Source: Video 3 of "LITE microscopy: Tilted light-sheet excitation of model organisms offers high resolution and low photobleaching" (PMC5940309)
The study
The authors built LITE, a microscope in which a thin, slightly tilted sheet of laser light enters from the side and lights the focal plane of a high-NA, coverslip-based objective. They tried it on several animals, a plant, a fungus and cultured human cells.

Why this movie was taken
It is the C. elegans example. Embryos were dissected from adults into M9 medium and mounted on a coverslip. The strain (LP447, klp-7::mNG) carries the kinesin MCAK (KLP-7) tagged with the fluorescent protein mNeonGreen; no other marker is described. There is a single panel, a z-series apparently shown as a 3D view inside a drawn box whose viewing angle can change, so apparent tilting may be the view and not the embryo. The grey scale appears inverted: darker means more fluorescence. The printed clock runs from 00:14 to 13:18, most likely minutes:seconds. Frame interval and scale are not given.

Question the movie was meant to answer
Where in the embryo is the tagged kinesin seen, in what detail, and how do its distribution and brightness behave over time?

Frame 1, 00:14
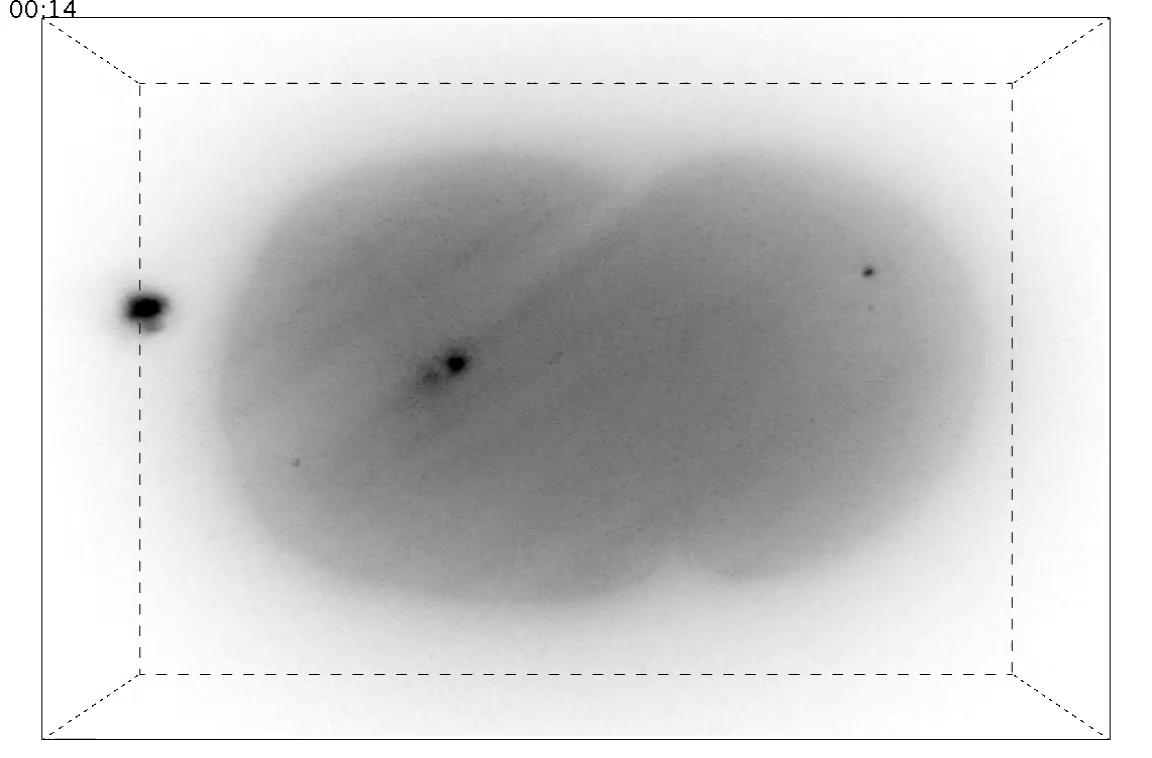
This is an early C. elegans embryo, in which KLP-7, the worm MCAK, is seen through its mNeonGreen tag. KLP-7 is a kinesin-13: rather than walking along microtubules, it uses ATP to peel tubulin from their ends. In other work on worm embryos it is found at centrosomes and at the holocentric kinetochores, and losing it leaves roughly twice the astral microtubules (PMC4500558). The movie asks when and where the tagged protein gathers as the embryo develops.

Most KLP-7 now lies in a diffuse cytoplasmic pool filling the embryo, a reserve that could be recruited locally. No bipolar spindle or aligned chromosomes are evident, so the embryo is probably between divisions or early in mitotic entry. One compact focus with a fainter, granular neighbour lies inside the wider half, and a much smaller point lies in the other half. These could be centrosomes or chromatin-associated KLP-7, but one frame cannot say which. The intense body just outside the embryo is probably a polar body, which would mark the anterior end.

Opposed indentations near mid-length fit either a pseudocleavage furrow in a zygote or the AB–P1 boundary. I lean toward two cells, because the foci sit in both halves, about half an embryo length apart, whereas a zygote's two centrosomes stay together beside the sperm pronucleus. No continuous boundary joins the notches; the oblique streaks are probably light-sheet shadows.

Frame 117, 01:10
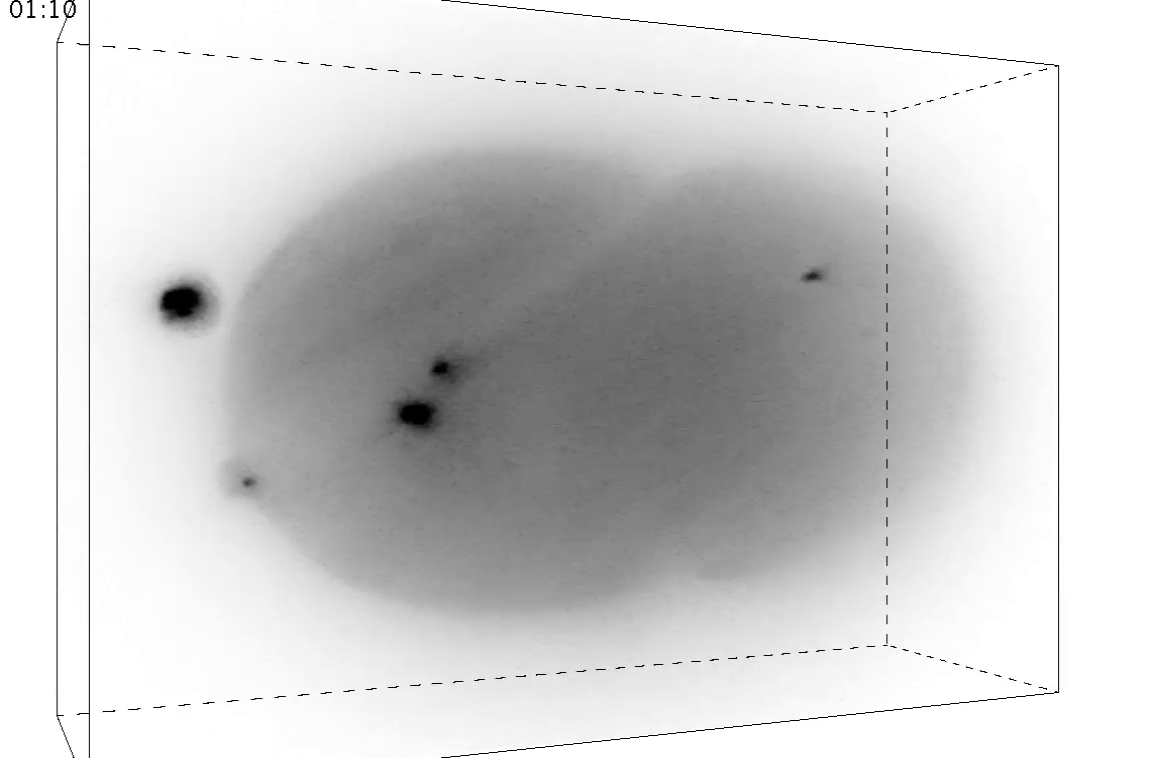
The two KLP-7 foci in the wider half are moving apart, most simply explained as a duplicated centrosome pair separating around a nucleus. The gap widens at each new time point but holds steady when only the view turns, so rotation alone probably does not create it. Dynein and growing microtubules probably drive the movement, though neither is labelled.

This supports the two-cell reading: a zygote's centrosomes accompany the sperm pronucleus, usually posterior, whereas this pair lies in the half nearest the polar body. AB therefore carries the pair. P1 already has two foci as well, seen by turns: the first fades at 00:42, at 00:56 it is barely there while a different point shows nearer the midline, and at 01:10 the first alone returns. The two sites lie roughly a tenth of an embryo length apart, so P1's centrosomes have probably separated already and each is caught only when a sampled plane crosses it.

A small bleb holding a KLP-7 point projects from the anterior surface, probably the second polar body. The lower AB focus now looks much brighter, but the foci flicker and the outer polar body also intensifies, so new KLP-7 recruitment is not yet established.

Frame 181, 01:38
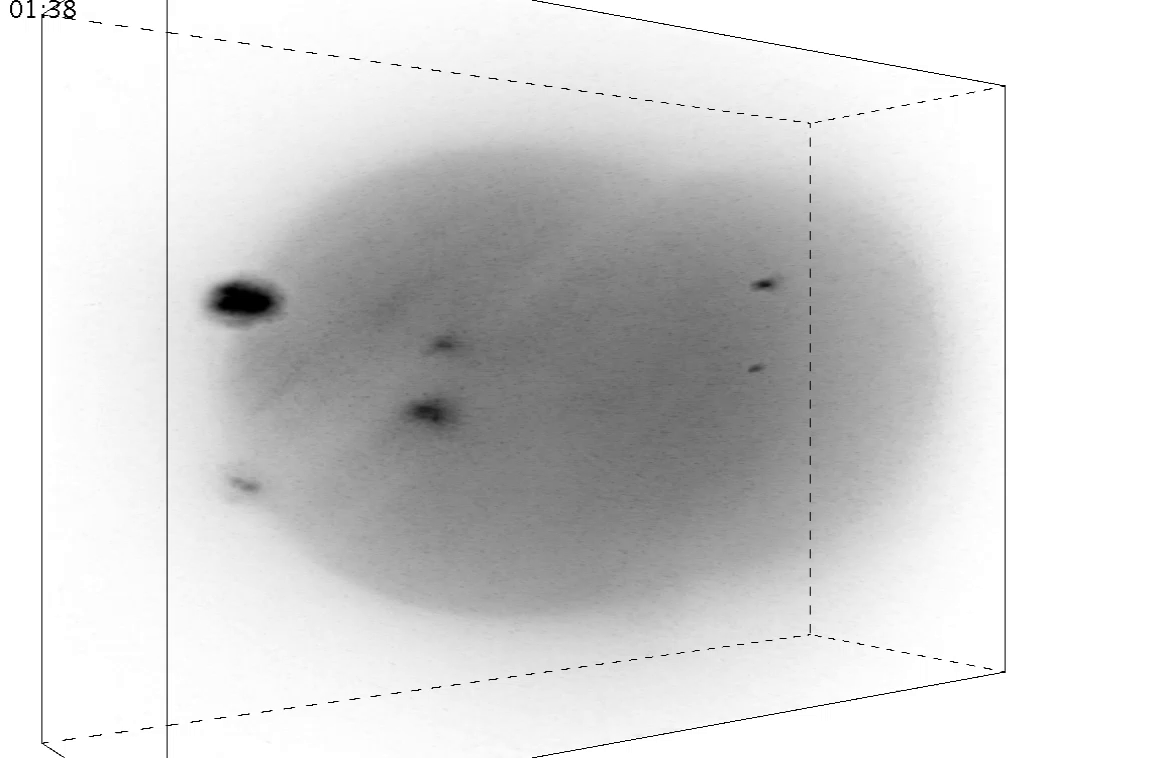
Each half now shows a KLP-7 pair at the same time, as expected if AB and P1 each have two duplicated centrosomes. The second P1 point is barely detectable at 01:24 and clear by 01:38, close to the place where a lone point showed at 00:56. It is therefore a returning centrosome rather than a new one: it either recruited KLP-7 again or came back into a sampled plane. The two lie well apart, so P1's centrosomes had separated before this interval.

The AB foci continue to move apart, stepping wider at each new volume, which fits ongoing centrosome separation around the nucleus. Both have also dimmed, so the earlier brightening of the lower one was not lasting recruitment. KLP-7 may be exchanging with the cytoplasm, but uneven z-sampling could do the same.

P1's pair lies across the long axis. In other work P1's centrosomes later rotate onto that axis before division; no such turn is visible yet.

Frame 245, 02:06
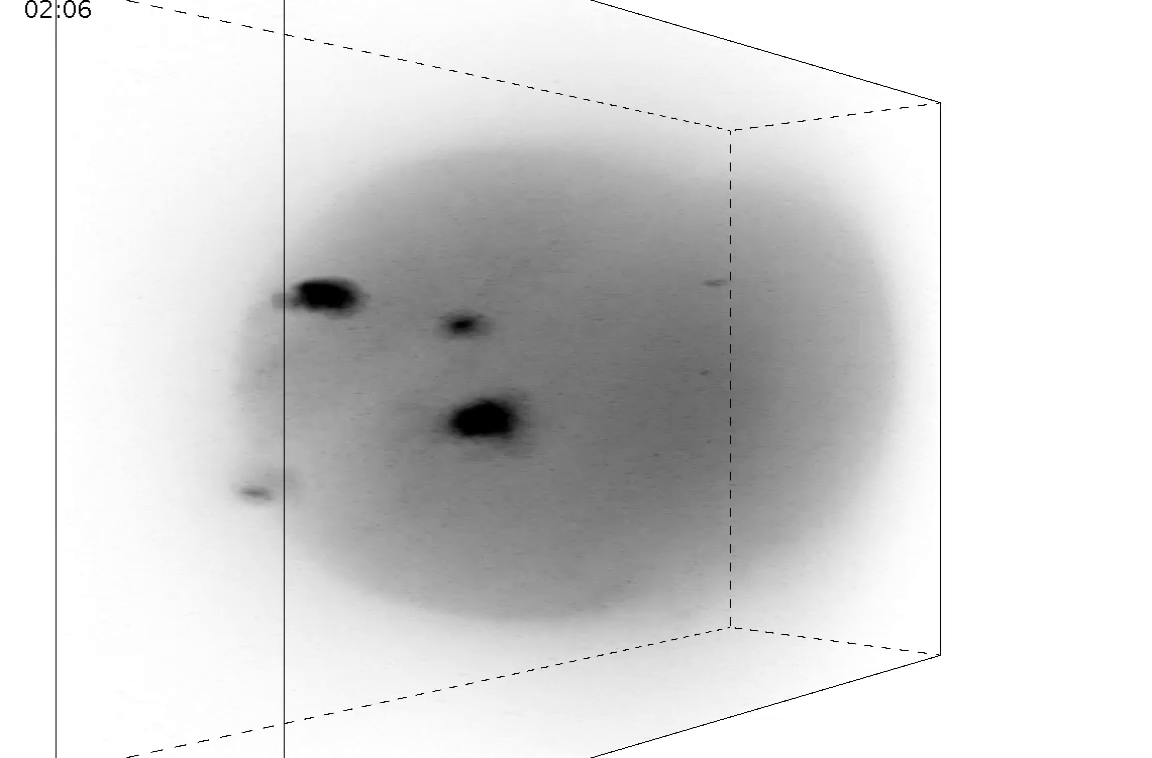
The AB centrosomes are gathering more KLP-7 as they continue to separate, probably maturing toward mitosis. At 01:52 the lower one becomes intense and sends out fine rays, longest toward the anterior. This aster shape is the best evidence so far that the foci are centrosomes, with some KLP-7 probably lying along or at the ends of astral microtubules. By 02:06 its core is larger while the rays are mostly lost, and its partner has also sharpened and darkened. The gap between them widens at both new volumes but holds while only the view turns.

P1's centrosomes brighten slightly at 01:52, then almost vanish by 02:06, still lying across the long axis. AB is known to enter mitosis before P1, which could explain stronger AB recruitment. So abrupt a fade in P1 more likely reflects coarse z-sampling than KLP-7 loss, and sampling may exaggerate AB's gain too. No spindle or aligned chromosomes are visible yet.

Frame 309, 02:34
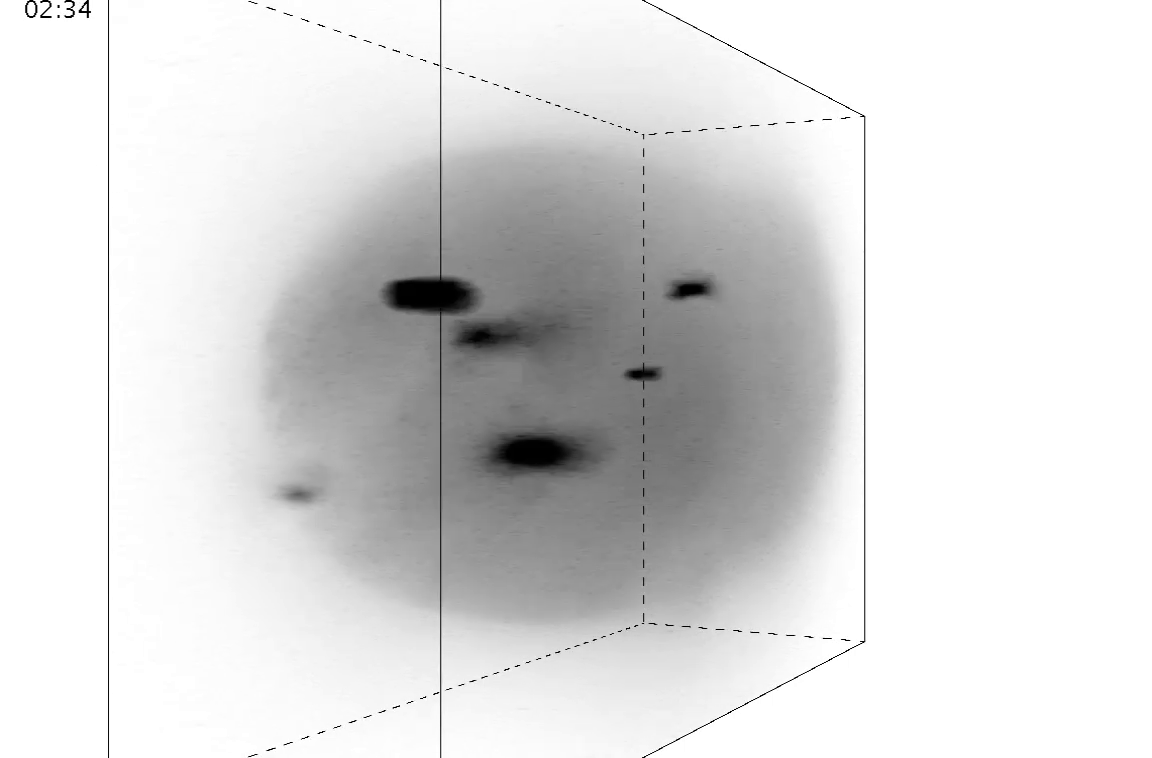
P1's centrosomes now hold clear KLP-7 signal again: both stay faint at 02:20, then darken together at 02:34 near their earlier sites. That recovery supports my view that they persisted through the fade. They probably recruited more KLP-7 as P1 approaches mitosis, though the outer polar body also strengthens, so sampling may contribute. The P1 pair looks more oblique, its lower member nearer AB, but the lower one lies deeper and shifts that way as the view turns. Judged by parallax, the pair still lies across the embryo with almost the same offset along the long axis as at 01:38, so rotation has not yet begun.

In AB, the centrosomes take another step apart by 02:20 and then separate only slightly more. The lower one keeps an intense core with a fringe of short rays, probably astral microtubules. The upper one stays weaker and trails signal posteriorly; the view stretches compact bodies this way, so its shape is ambiguous. A slightly paler zone between them may be the nucleus, and no spindle is evident.

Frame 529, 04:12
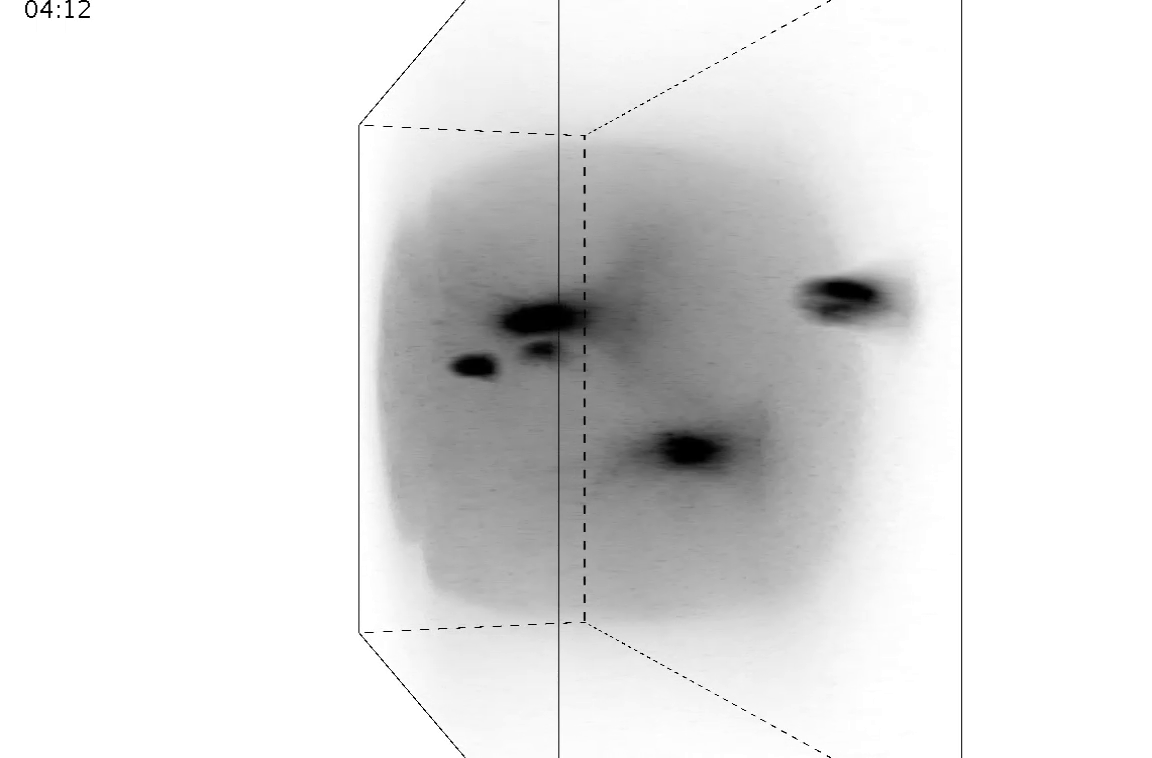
P1's centrosome pair is probably rotating from across the embryo toward its long axis, the orientation P1 needs to divide its fate determinants unequally. Through 03:16 the two KLP-7 foci stay well apart across the embryo. The upper one is then lost behind an AB centrosome, and by 04:12 two foci lie at nearly the same level, one further posterior. The view turns about an axis crossing the embryo, which should preserve that separation, so turning alone no longer explains the tilt I doubted earlier. Identities remain provisional because of the overlap. In other work, dynein at the cortex pulls on astral microtubules to drive this turn.

AB's centrosomes sit at different depths, so the earlier flat view understated their spacing, which now changes little. The lower one fades and recovers. The upper one becomes intense and remains so at 04:12, suggesting continued maturation, though depth sampling and overlap may contribute. A paler zone between them could be the nucleus; no spindle is evident.

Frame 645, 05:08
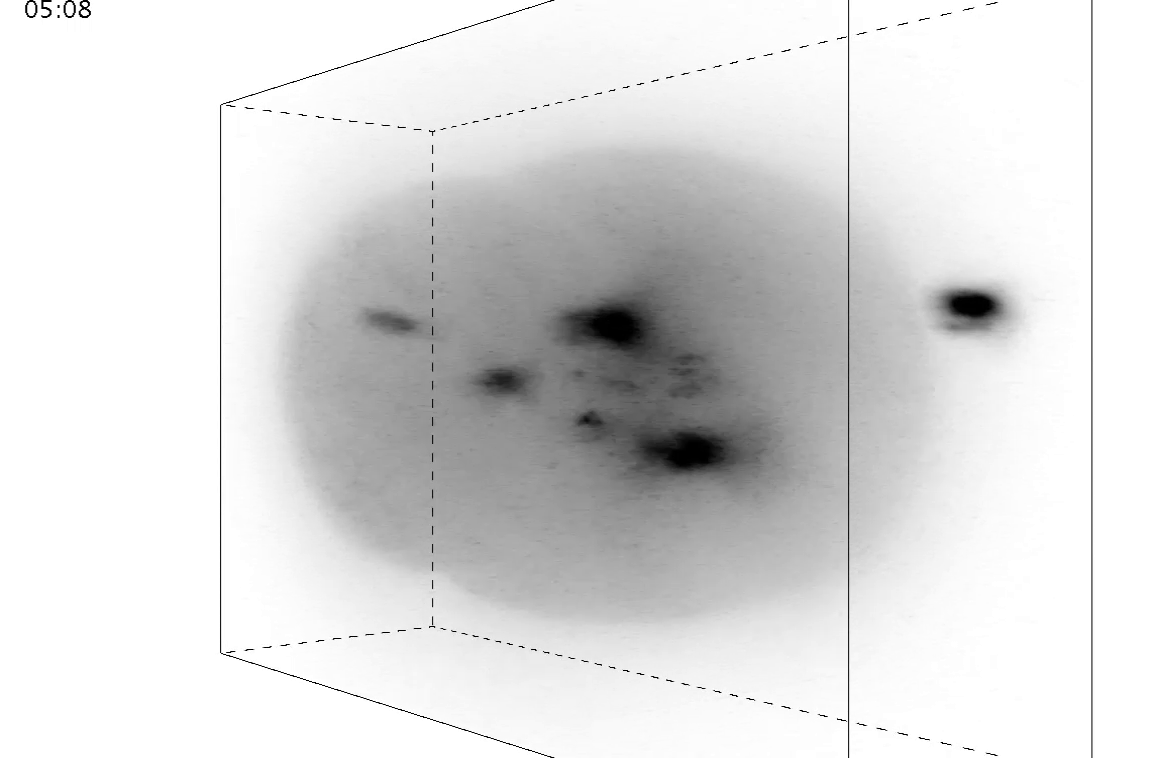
AB has probably entered prometaphase: KLP-7 is now appearing in the region between its two centrosomes, most likely on condensed chromosomes or their kinetochores. Faint streaks occupy this region at 04:40, small patches lie beside the upper centrosome at 04:54, and scattered clusters are clear by 05:08. This supports my nucleus reading of the paler zone, and its envelope has probably become permeable, letting spindle microtubules reach the chromosomes. The clusters form no single plate, as expected before alignment. In other work, kinetochore KLP-7 helps release faulty microtubule attachments. The turning view reveals depth but does not explain clusters emerging between intense poles.

P1's two centrosomes now separate clearly from AB's, confirming a pair spread substantially along the long axis. Their tilt goes steadily from nearly level to the posterior member lying higher, in steps at 04:40 and 04:54. This is one continuing turn in the same direction as before, so the axis has overshot the long axis by roughly 20 degrees rather than rocking back and forth. Both dim at 05:08; given their earlier fade and recovery, KLP-7 loss is unproven. P1 shows no chromosome signal, consistent with its later mitosis.

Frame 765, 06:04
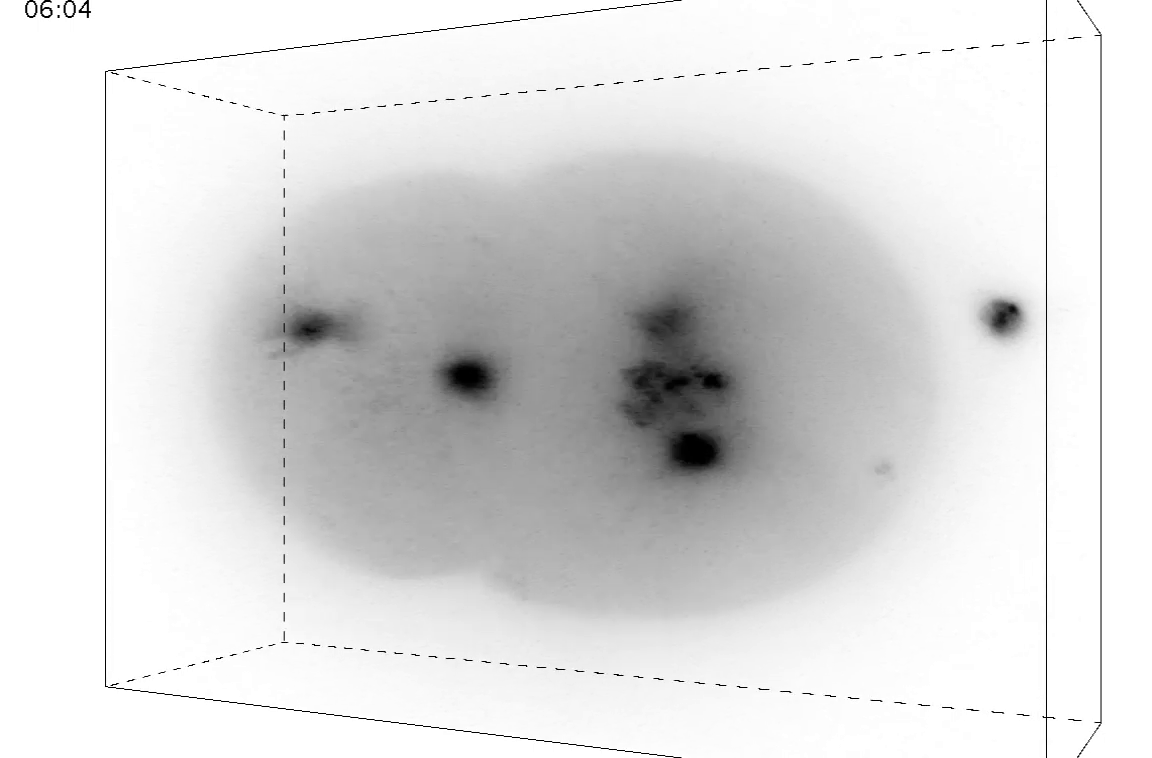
AB's chromosomes are probably congressing toward the spindle midzone. KLP-7 clusters, still scattered at 05:22, form a dense patch nearer the lower pole at 05:36. By 05:50 they make a compact band between the poles, and by 06:04 it is darker and resolves into beads and short curved lines. Worm chromosomes are holocentric, so these lines probably trace kinetochores along their lengths. The band is still broad, from incomplete alignment or an oblique view of the plate. The poles show no clear separation, and the clusters have not split, so anaphase has not begun. The upper pole fades abruptly at 06:04, which sampling could explain.

P1's centrosomes regain strong KLP-7, the anterior one at 05:22 and the posterior one at 05:36 with short astral rays, so the dimming at 05:08 was not lasting loss. Both stay near the long axis, suggesting rotation is largely complete; the turning view probably explains much of their wider spacing. P1 has only faint granularity between its poles, so it still lags AB.

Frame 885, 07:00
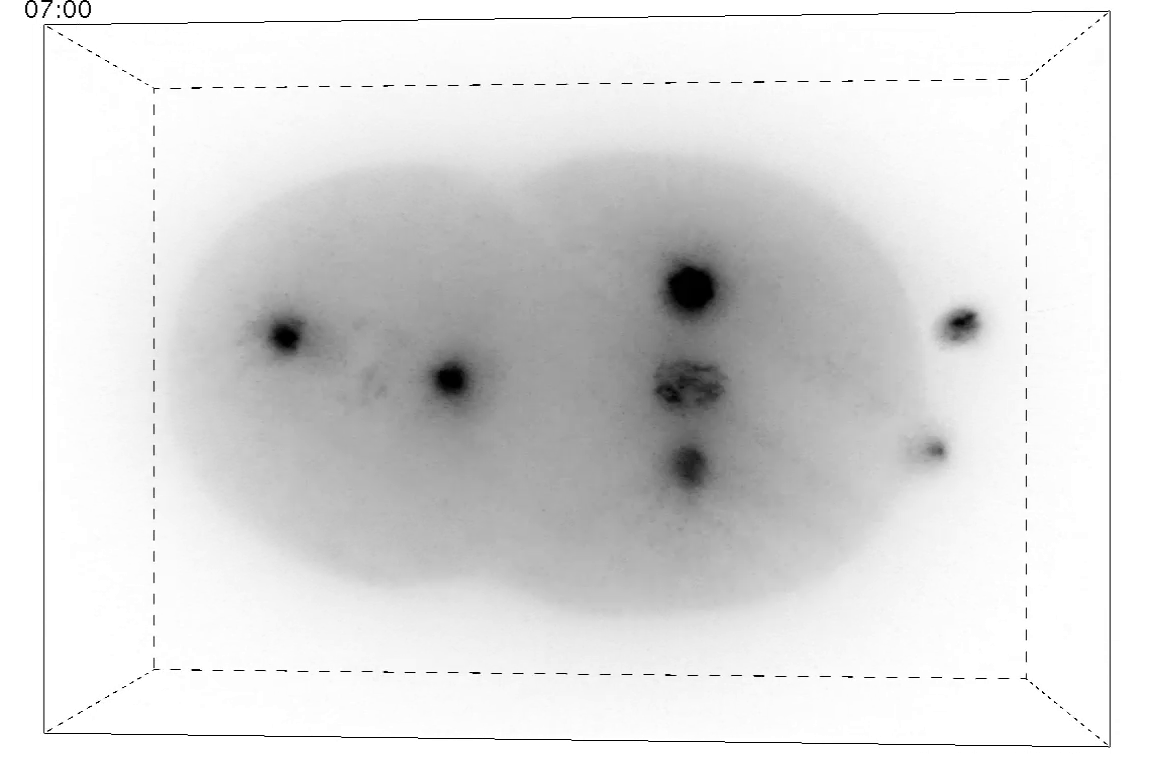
AB's chromosomes have probably tightened toward metaphase alignment. From 06:18 the broad KLP-7 cluster contracts into a compact band midway between the poles, with beads around a paler center. This rosette fits holocentric kinetochores on a plate seen obliquely; opposite rows could also be sister kinetochores facing the two poles. The poles move apart stepwise, with a slight pause at 06:46. Turning the view alone should not do this, so the spindle is lengthening or tilting in depth. No chromosome gap is visible, so anaphase remains unproven. Fine astral rays persist beyond the lower pole. The upper pole becomes intense at 07:00 as the lower fades, a swap that sampling could cause.

P1 is probably entering prometaphase: small, curved KLP-7 patches appear between its centrosomes at 07:00, clearer than the earlier granularity. AB's clusters became clear at 05:08, a lag of about two minutes, consistent with the known AB–P1 asynchrony. P1's centrosomes dim through 06:46, then recover, keeping their near-long-axis alignment.

